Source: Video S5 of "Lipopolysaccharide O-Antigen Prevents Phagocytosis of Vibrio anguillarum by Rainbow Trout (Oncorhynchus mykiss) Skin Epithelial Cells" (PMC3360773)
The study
The authors isolate motile epithelial cells from rainbow trout scales, add the fish pathogen V. anguillarum (wild type or mutants) and film how cells and bacteria interact.

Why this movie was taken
It shows one of three single-gene deletion mutants, ΔwbhA. The gene encodes a putative methyltransferase and lies in a gene cluster for the O-antigen, the outer sugar chain of bacterial lipopolysaccharide. Bacteria were added at 10^5 per ml to epithelial cells on poly-L-lysine-coated glass, without mannose pretreatment. Single grey panel, unstained, no fluorescent marker; inverted live-cell microscope, 60× oil objective. The small bodies scattered on the glass are bacteria; the large cell is a skin epithelial cell, which the paper describes as having a thin, canoe-shaped lamellipodium at its leading edge and a cell body at the back. Recordings were made for 20 min at 30 frames per second; the time span of this clip is not stated. No clock or scale bar; a text label is printed at the bottom.

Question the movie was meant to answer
What happens when a skin epithelial cell and ΔwbhA bacteria meet?

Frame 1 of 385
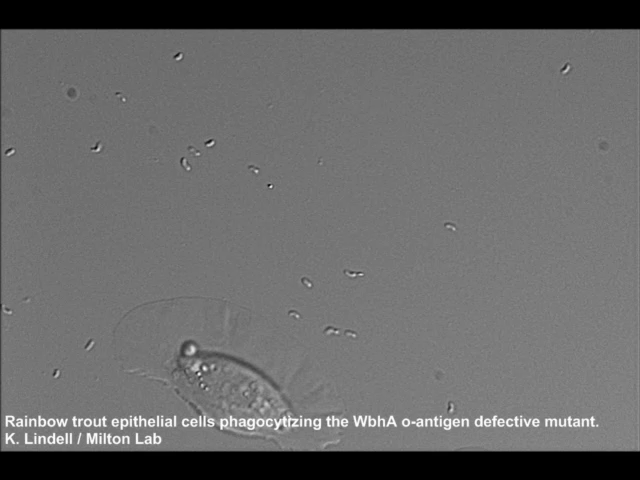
A fish skin epithelial cell, a keratocyte, is poised at the edge of a field of ΔwbhA bacteria, and none is clearly in contact with it yet. In keratocytes generally, actin polymerises against the front membrane while adhesions and myosin contraction pull the body along, so the cell glides with a nearly constant shape. This one is polarised for that: a broad, very thin lamellipodium, visible mainly by its faint rim and a few radial folds or ribs, fans out ahead of a thick, elongated body. The body holds the nucleus and most organelles; refractile vesicles cluster at one end, beside a round bulge that may be a bleb or a large vesicle. Their contents cannot be told from this frame, and earlier uptake is possible.

The bacteria are short, curved rods, some paired end to end as if dividing, lying singly or in loose groups ahead of and beside the cell. Poly-L-lysine, being positively charged, probably helps hold them to the glass.

The mutation probably alters the O-antigen, the outermost sugar layer a host cell would touch. The test is whether the advancing cell pushes such bacteria aside, passes over them, or binds and internalises them. The printed label claims phagocytosis, but this frame shows only the starting arrangement; movement must come from later frames.

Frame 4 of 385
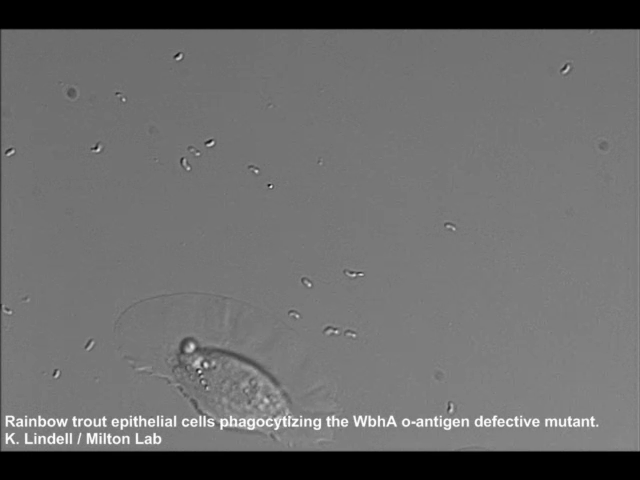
The keratocyte is already crawling toward the bacteria, and its front, body and rear advance together. The lamellipodial rim and the thick body have both shifted forward slightly, while the ragged trailing margin has drawn in behind them. The surrounding bacteria have not moved, so this is true displacement of the cell rather than stage drift. The cell keeps its fan shape, as expected if actin assembly at the front is balanced by adhesion release and probably myosin-driven contraction at the rear. The round bulge and the vesicles travel with the body and keep their arrangement, so they belong to the cell or are firmly held by it.

The rim can now be traced further along the flank facing the nearest bacteria, leaving only a narrow gap, but no bacterium is clearly touched or displaced. The bacteria show no swimming, so the encounter so far depends on the cell's own motility. Binding and uptake remain untested.

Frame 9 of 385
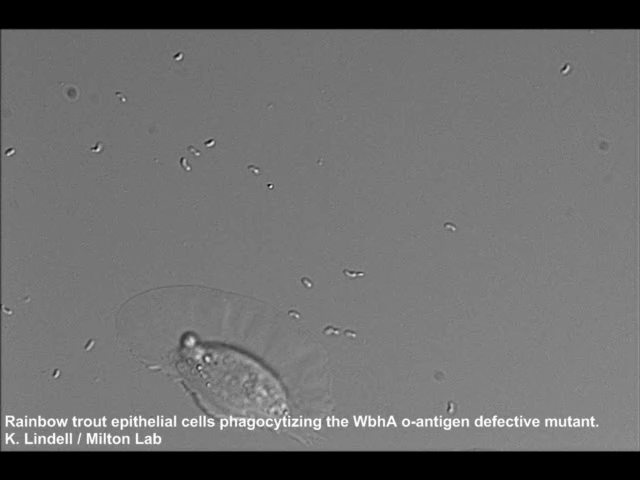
The keratocyte has now probably made its first contact with a ΔwbhA bacterium, by gliding up to it. The lamellipodial rim advances in small, even steps, closing the gap noted earlier until it meets the nearest rod at the cell's flank. That rod keeps its position and angle, so it is neither pushed ahead nor drawn inward yet. Contact at this thin edge does not show binding: the membrane could stick to the rod, or simply be about to pass over or under it.

The edge neither stalls nor bulges locally at the contact, so actin assembly there probably continues as in ordinary crawling, with no visible phagocytic cup. The body and its round bulge keep pace with the front, while the ragged rear margin retracts and leaves fine strands, probably retraction fibres where adhesions release late. The paired rods beyond are still ahead of the visible rim, and no uptake is seen.

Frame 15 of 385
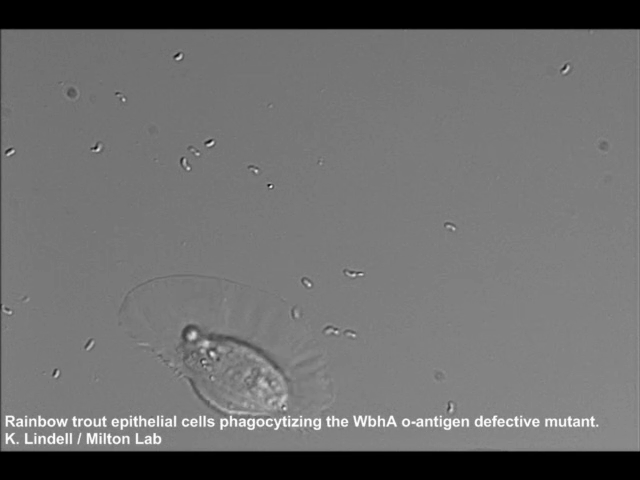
The keratocyte is now acting mechanically on the first bacterium: as the lamellipodial rim sweeps up to and around it, the rod pivots. It kept its angle at first contact, then turned through a large part of a right angle over the last few frames while its centre barely moved. Neighbouring rods a short distance ahead stayed fixed, so the turn comes from the cell, and it strengthens the earlier reading of contact.

The rod is probably held to the glass only loosely or at one point, and is levered round by the protruding edge. Alternatively, membrane may have bound one end and actin flow dragged it. The rod is neither pushed ahead nor carried toward the body, so firm binding is unproven, and whether it lies over, under or within the thin sheet cannot be told.

The rim advances smoothly past this spot with no visible cup, and the body and ragged rear keep following, so crawling continues undisturbed. Internalisation is not shown.

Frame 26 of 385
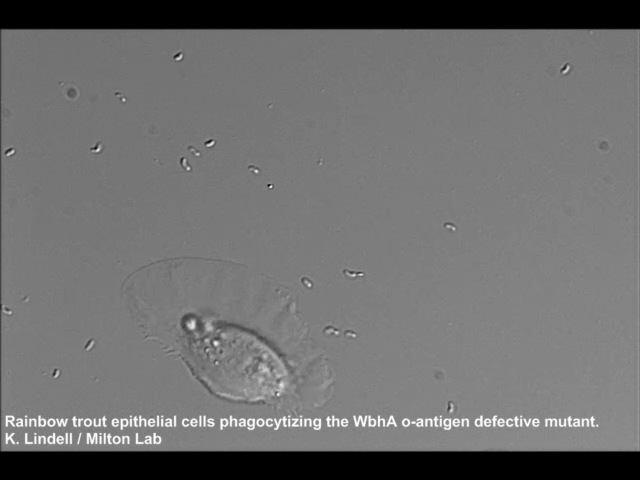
The keratocyte's lamellipodium is now responding locally where it meets the bacterium. The broad front still glides ahead evenly and the body follows, but the margin around and behind the rod has become scalloped and folded, with a notch setting off a separate lobe at the rear of that flank. This weakens the earlier view of undisturbed crawling. Probably actin protrusion and adhesion have become uneven there, making the sheet ruffle. Contact with the rod could trigger this, but keratocyte flanks also fold without bacteria.

The rod changes angle again and loses its crisp outline, ending as an indistinct feature among the folds, while its position shifts only slightly. Neighbouring rods stay sharp and fixed, so the change is local: membrane probably wraps or covers it, or tilts it out of focus. It is not clearly carried toward the body, as rearward transport would require; the body is instead closing the distance. Engulfment may be starting, but no closed vacuole is visible.

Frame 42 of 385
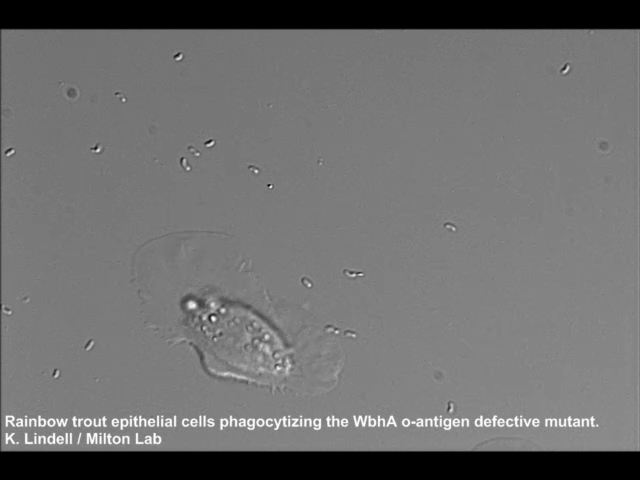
The keratocyte is reorganising its lamellipodium: the once continuous sheet is splitting into a narrower front lobe and a spreading lobe at the end of the body near the paired rods. Between them the flank folds and its crisp rim retreats toward the body. Probably protrusion has weakened locally and persisted at either side; bacterial contact could contribute, but such splitting also occurs in uninfected keratocytes. The front and body still advance, and the concave rear suggests contraction.

As the folds withdraw, the cell lets the first bacterium go: the blurred rod shifts outward by about its own length within two frames and turns sharp again just outside them. It was therefore displaced, not engulfed, when its outline blurred. It then lies still until a very faint margin spreads back across the gap and reaches it; at that moment the rod turns, blurs and fades. Thin membrane has probably recovered it, though detachment or defocus could look the same.

The spreading lobe now reaches the nearer paired rod, which has hardly moved. A second cell's rim is entering the field. Internalisation remains unproven.

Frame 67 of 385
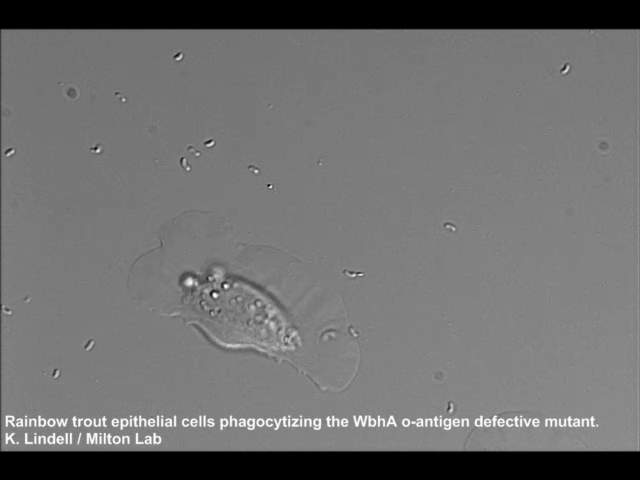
The keratocyte now spreads back across the flank between its two lobes and takes the nearer paired bacterium inside its lamellipodial outline, so the earlier splitting was temporary. Under or on the faint returning margin, the first bacterium reappears as a blurred body and drifts more than its own length toward the cell body, then fades before reaching it. It has probably been recaptured, but its end is unseen.

The pair first pivots into an angle as the sheet folds toward it; the folds then open into a smooth rim that advances past the nearer rod. That rod separates from its partner, shifts about one rod length toward the body and ends as a blurred, arched feature well behind the edge, while the partner turns but stays sharp at the rim. Membrane has probably gripped the nearer rod, and rearward actin flow may be starting to pull it. This is the best sign of capture so far, but the rod could still lie under or on the sheet rather than in a vacuole.

The single rod alongside is nudged outward and pivots as the rim reaches it, then disappears through covering, uptake or detachment. The front, meanwhile, has notched into separate lobes, yet the body keeps advancing.

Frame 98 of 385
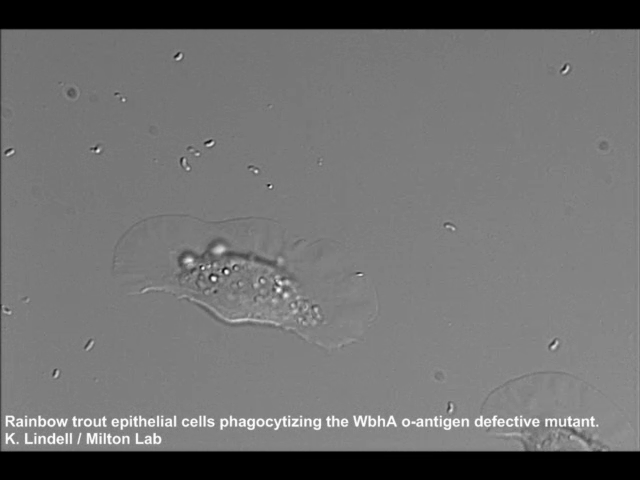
The keratocyte now appears to have carried its captured ΔwbhA bacterium into the cell body, the strongest sign of uptake so far. After its brief inward shift the arched rod stayed nearly still on the glass while the body closed on it, then merged with the granules at that end and advanced with them, leaving no visible rod behind. Lamellipodial actin in strongly adherent keratocytes barely moves over the substrate (PMC3086868), so a rod bound to it reaches the body mainly as the cell moves forward. Probably it is internalised, but attachment to the outer surface is not excluded.

Its former partner at the rim tilts and disappears; in the same step a free rod shows for one frame on the glass behind the lobe, so the partner may simply have come loose. The other pair pivots at contact, then one member vanishes while the other stays sharp as the sheet spreads around it. At the front, a lobe withdraws, a rod settles in the notch, and it vanishes as the reuniting margin closes in. Another rod lands ahead of the second cell. Bacteria therefore arrive from the medium, as expected of a motile species (PMC4572688), and sudden losses need not be uptake. The sheet is broad and nearly continuous again, so capture has not impaired crawling.

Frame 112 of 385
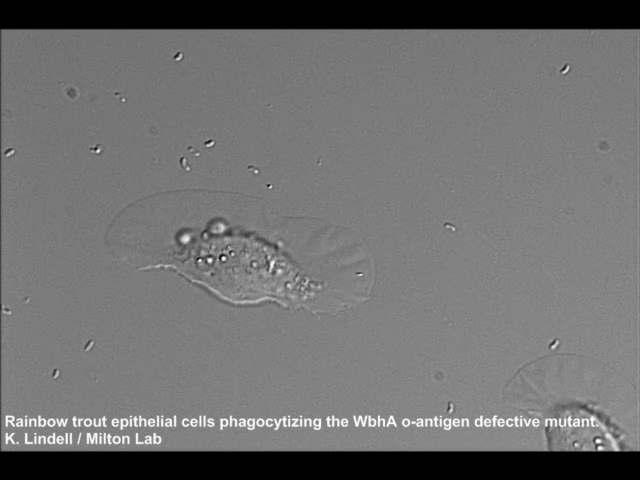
The keratocyte is now crawling on with what is probably an engulfed bacterium aboard, because a bright, rod-shaped body has sharpened among the vesicles of the cell body. It emerges from a blurred cluster and advances with the body, as cargo would. This modestly strengthens the case for uptake, but a reoriented vesicle or a rod stuck to the outer surface could look the same, and which captured bacterium it would be cannot be told.

By contrast, the sharp rod in the flank lobe stays fixed on the glass while the lobe slides past it. It is covered or overlapped but not yet transported, so contact does not lead at once to capture.

That lobe's rear retracts faster than its front advances, and radial folds deepen across it, probably as contraction and uneven adhesion buckle the thin sheet. A step in the margin now separates it from the smooth main front, which is closing on the next small bacterium ahead. The second keratocyte likewise nears a rod, without clear contact.

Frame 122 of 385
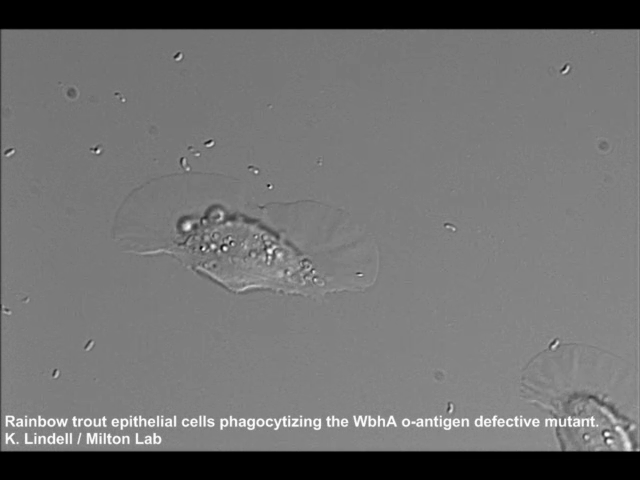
Both keratocytes are meeting new ΔwbhA bacteria by crawling up to them. The second cell's rim now meets the rod just ahead of it, while the main cell's front reaches the lower end of the curved rod in the cluster. Neither rod has visibly shifted or turned, so this is first contact, not capture.

The main cell's flank lobe advances alongside the front, but the step between them persists as a notch, with the small bacterium still outside it. Protrusion is probably stalled locally; the bacterium cannot be clearly blamed, since no contact is visible. The rear margin pulls in to an angular, taut outline, consistent with contraction between remaining adhesions.

The rod beneath or above the flank lobe stays fixed as the lobe's rear edge closes on it, so it may yet be left behind. The rod-shaped body I flagged as likely cargo advances with the cell body but breaks up into a less rod-like bright cluster. That weakens its identification as a bacterium, since regrouped vesicles could look the same.

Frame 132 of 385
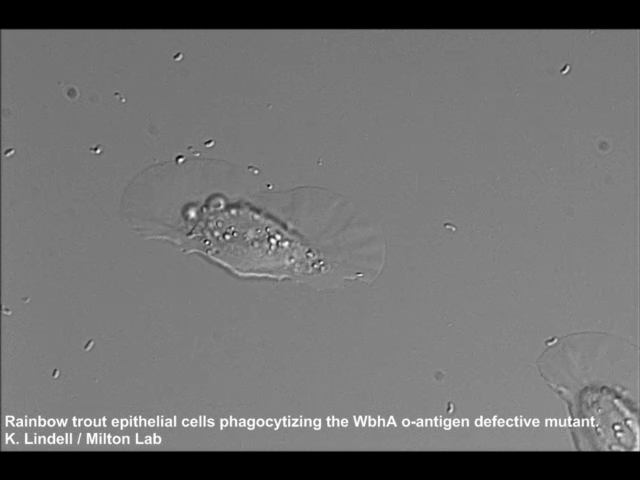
Both keratocytes are now turning the ΔwbhA bacteria they had just touched, so the force reaches the rods only after a delay. The main cell's rim first slides along the curved rod, which holds its angle for most of this interval. The rod then abruptly shortens into a compact, high-contrast body at the rim, probably because it has pivoted or tipped on end. The second cell's rod rotates more gradually and stays at the flank as the rim moves past. Membrane adhesion or simple leverage by the protruding edge could explain both; neither rod has been carried inward.

The main cell's notch flattens as its margin advances almost to the small bacterium, so the stalled protrusion I suspected is recovering. Meanwhile the body moves forward and the rear's angular corner smooths, probably as an adhesion releases. The flank lobe's retracting rear has reached its stationary rod: overlap has not produced transport, and this rod may escape or be caught by the edge.

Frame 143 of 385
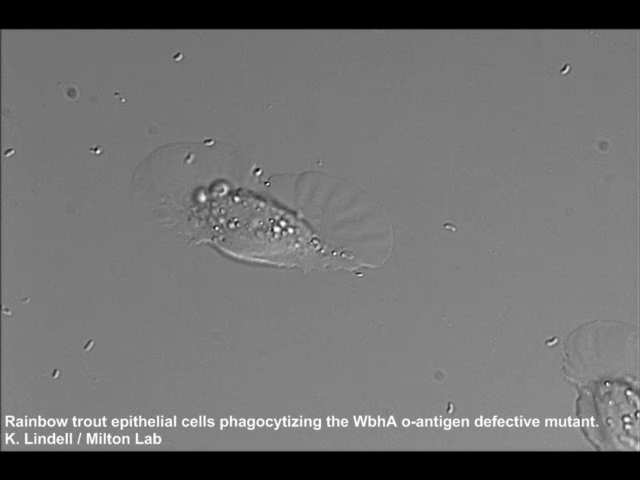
The main keratocyte now handles bacteria one after another at its front edge, but clearly keeps only one, while two others that were touched get away. The tipped rod slips inside the rim and blurs, then reappears sharp just ahead of it, swings flat along the edge and vanishes between two frames with no trace inside the sheet. Crossing the rim can therefore be reversed, and the final loss fits detachment at least as well as uptake. The small bodies just ahead, probably another ΔwbhA bacterium or pair, hold still until the rim arrives, then become a single upright rod at the edge. That rod next lies blurred well inside, about a rod length nearer the body. Membrane has probably adhered to it and drawn it inward, since the advancing edge alone would not shift it that way, but a closed vacuole is not visible. The next rod is just meeting the rim.

The flank lobe has retracted off its stationary rod, and the second cell has moved off the rod it turned, so neither contact led to capture.

The notch between lobes has deepened again, against my reading of recovery; its bordering rod has turned compact, probably tipped on end. Strands at the opposite flank suggest late adhesion release there.

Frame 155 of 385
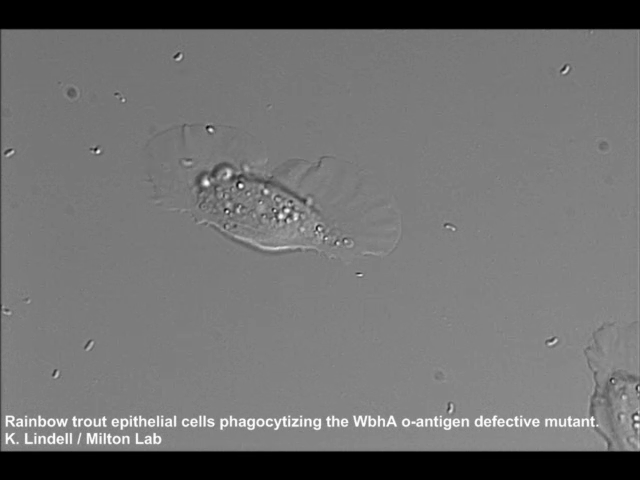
The keratocyte is now gathering in the bacterium at its notch. The rod sits fixed and sharp for most of the interval; then it blurs, shifts off its spot and ends as a faint feature against the advancing body, as the two lobes close in. The smaller body beside it is lost in a dark fold of the flank lobe, which has ruffled, probably because protrusion there is uneven. Membrane has probably lifted or wrapped the rod, but lying over or under the cell is not excluded.

The rod already inside the front lobe turns and hardly moves on the glass while the body closes on it, again fitting attachment to a nearly stationary actin network rather than fast inward transport.

The rod at the leading rim is first displaced forward and pivots, so contact can push a bacterium. It then holds still while the rim catches up and begins to pass it. Crawling continues throughout. The rods released earlier by both cells remain behind, so capture is still selective or chancy.

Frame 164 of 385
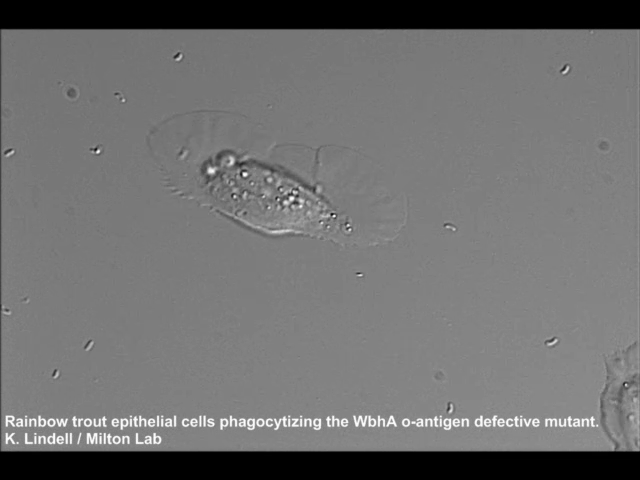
The keratocyte has now swept its front over the bacterium at its leading rim. The rod edges slightly forward with the rim, then vanishes abruptly, and a smooth, unbroken margin advances past the site. Sudden loss fits quick covering or uptake, but detachment is possible and no vacuole is visible.

The rod already inside the front lobe turns back and forth, hops forward once, then drifts partly back. Overall it advances about as far as the body, so the gap no longer closes. This weakens my reading of attachment to a nearly stationary actin network: the rod is more probably loosely tethered on the surface, or free to tumble in a roomy vacuole.

The flank lobe regains an even, arched edge, and its ruffle straightens into one fold running from rim to body, so protrusion has recovered there. Short, fine spikes along the trailing flank probably mark late adhesion release. The second cell retreats further, leaving its turned rod behind.

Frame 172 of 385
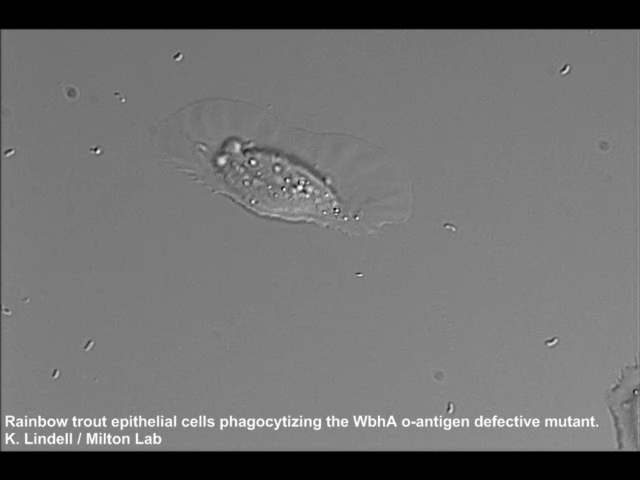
The keratocyte is now drawing the bacterium inside its front lobe toward the cell body. The rod first tumbles and moves briefly forward, widening the gap. It then travels sideways across the glass toward the body, faster than the body approaches, and ends tilted near its bulge. This restores some support for attachment to the actin network: in keratocytes inward flow is fastest toward the myosin-rich rear, and it rises from the centre of the front toward the sides when adhesion is weak (PMC3086868), which could explain the slow transport I saw earlier. The tumbling still suggests a flexible hold or a loose vacuole, and no enclosing membrane is visible.

A rod-like feature appears beside the bulge, which could be a recently contacted bacterium, but a vesicle or fold could look alike. The small body on the shoulder at the base of the flank fold is not new: the cell had carried it there since well before these contacts, so it is a long-held vesicle or older cargo.

The fold itself shortens and disappears, and the lobes align into a nearly continuous margin, probably as buckling tension relaxes. Trailing spikes lengthen as that flank retracts, so crawling continues during bacterial handling.

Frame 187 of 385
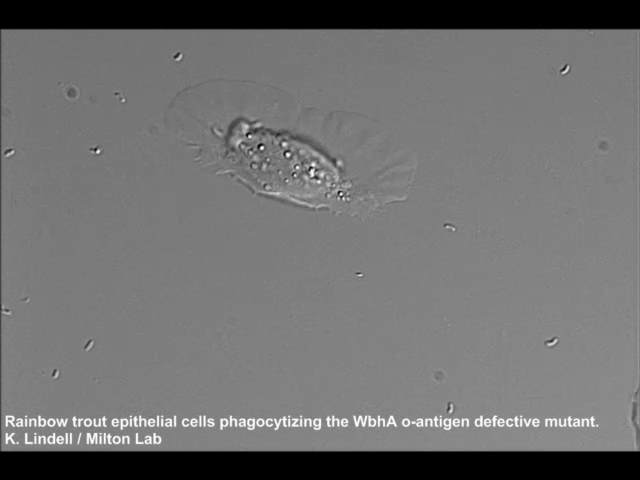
The keratocyte is now carrying its captured ΔwbhA bacterium along with the cell body. The rod first tumbles, swinging from nearly flat to steep, then settles at one tilt and advances across the glass with the body, keeping a small, nearly constant gap to the bulge. Its hold on the cell has probably tightened, through more membrane adhesion or a snugger compartment. The inward transport I reported has largely stopped short of the body, and the rod remains distinct, so fusion with the body or enclosure in a vacuole is not shown.

The rod-like feature beside the bulge and the small body at the flank also travel with the cell, consistent with cargo but not identifying them as bacteria.

The lamellipodium briefly forms a smooth margin, then splits again as the flank lobe lags, notches and folds radially. No newly contacted bacterium is evident there, so such splitting can probably arise from uneven protrusion alone. The granules at the trailing end bunch together as the rear contracts, while the second cell has almost left the field.

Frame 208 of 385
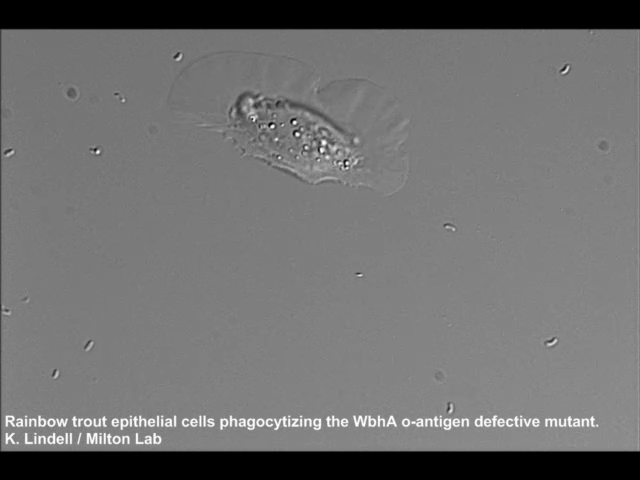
The keratocyte has now brought its captured ΔwbhA bacterium up against the cell body. The tilted rod swings upright as the gap to the bulge closes, leans against the bulge, then stands upright along its side again. It stays a distinct rod throughout and advances with the body. The cell therefore holds it firmly, but being held at the margin is not the same as fusion with the body: a snug vacuole and attachment to the outer surface would look alike. A granule just inside the bulge also grows more conspicuous, but it is not this rod, which remains visible outside. The small body on the opposite shoulder keeps its place on the moving cell.

Front and body advance by nearly the same distance, so motility continues. The notch between the lobes deepens with no bacterium evident, again suggesting uneven protrusion, while the flank lobe's ragged trailing tip becomes a smooth, rounded edge, probably through renewed actin assembly. Long strands remain at the opposite flank, probably late-releasing adhesions. The front is nearing another rod, without clear contact.

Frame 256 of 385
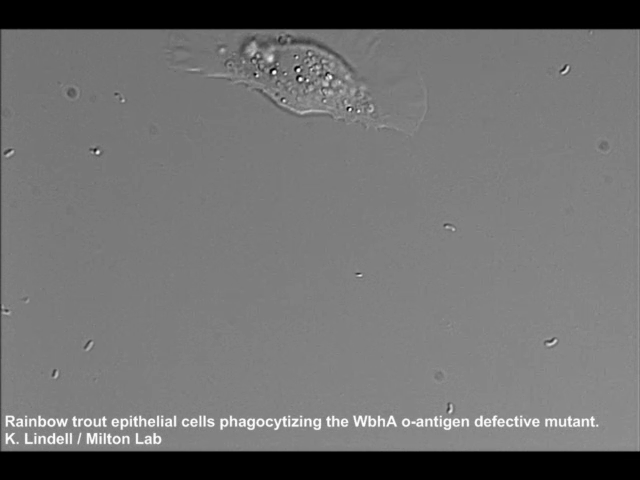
The keratocyte has now captured another ΔwbhA bacterium, the rod its front was nearing. The rod is first nudged slightly forward at contact, then the rim passes it. Inside the lamellipodium it turns repeatedly and creeps toward the body, then shifts about three of its lengths faster and ends blurred beside the bulge. During that fast shift the flank's edge is retracting and the body's near end moves away in the same direction, but the rod outpaces both, so neither the body's advance nor sweeping by the edge explains it. The rod is probably coupled through the membrane to inward-flowing actin, the clearest support so far for that reading.

The bacterium held earlier stays beside the bulge, still rod-like at first. A small ring-shaped body then travels in its place, which could be the rod seen end-on or in a small vacuole, or a different vesicle. No rod appears on the glass uncovered behind the cell, so the earlier capture was probably retained, inside or firmly attached.

The notch between the lobes closes without apparent bacterial involvement, and the ragged rear becomes a taut arc, consistent with contraction after adhesion release. The body keeps advancing, but the front has left the field, so protrusion there can no longer be followed.

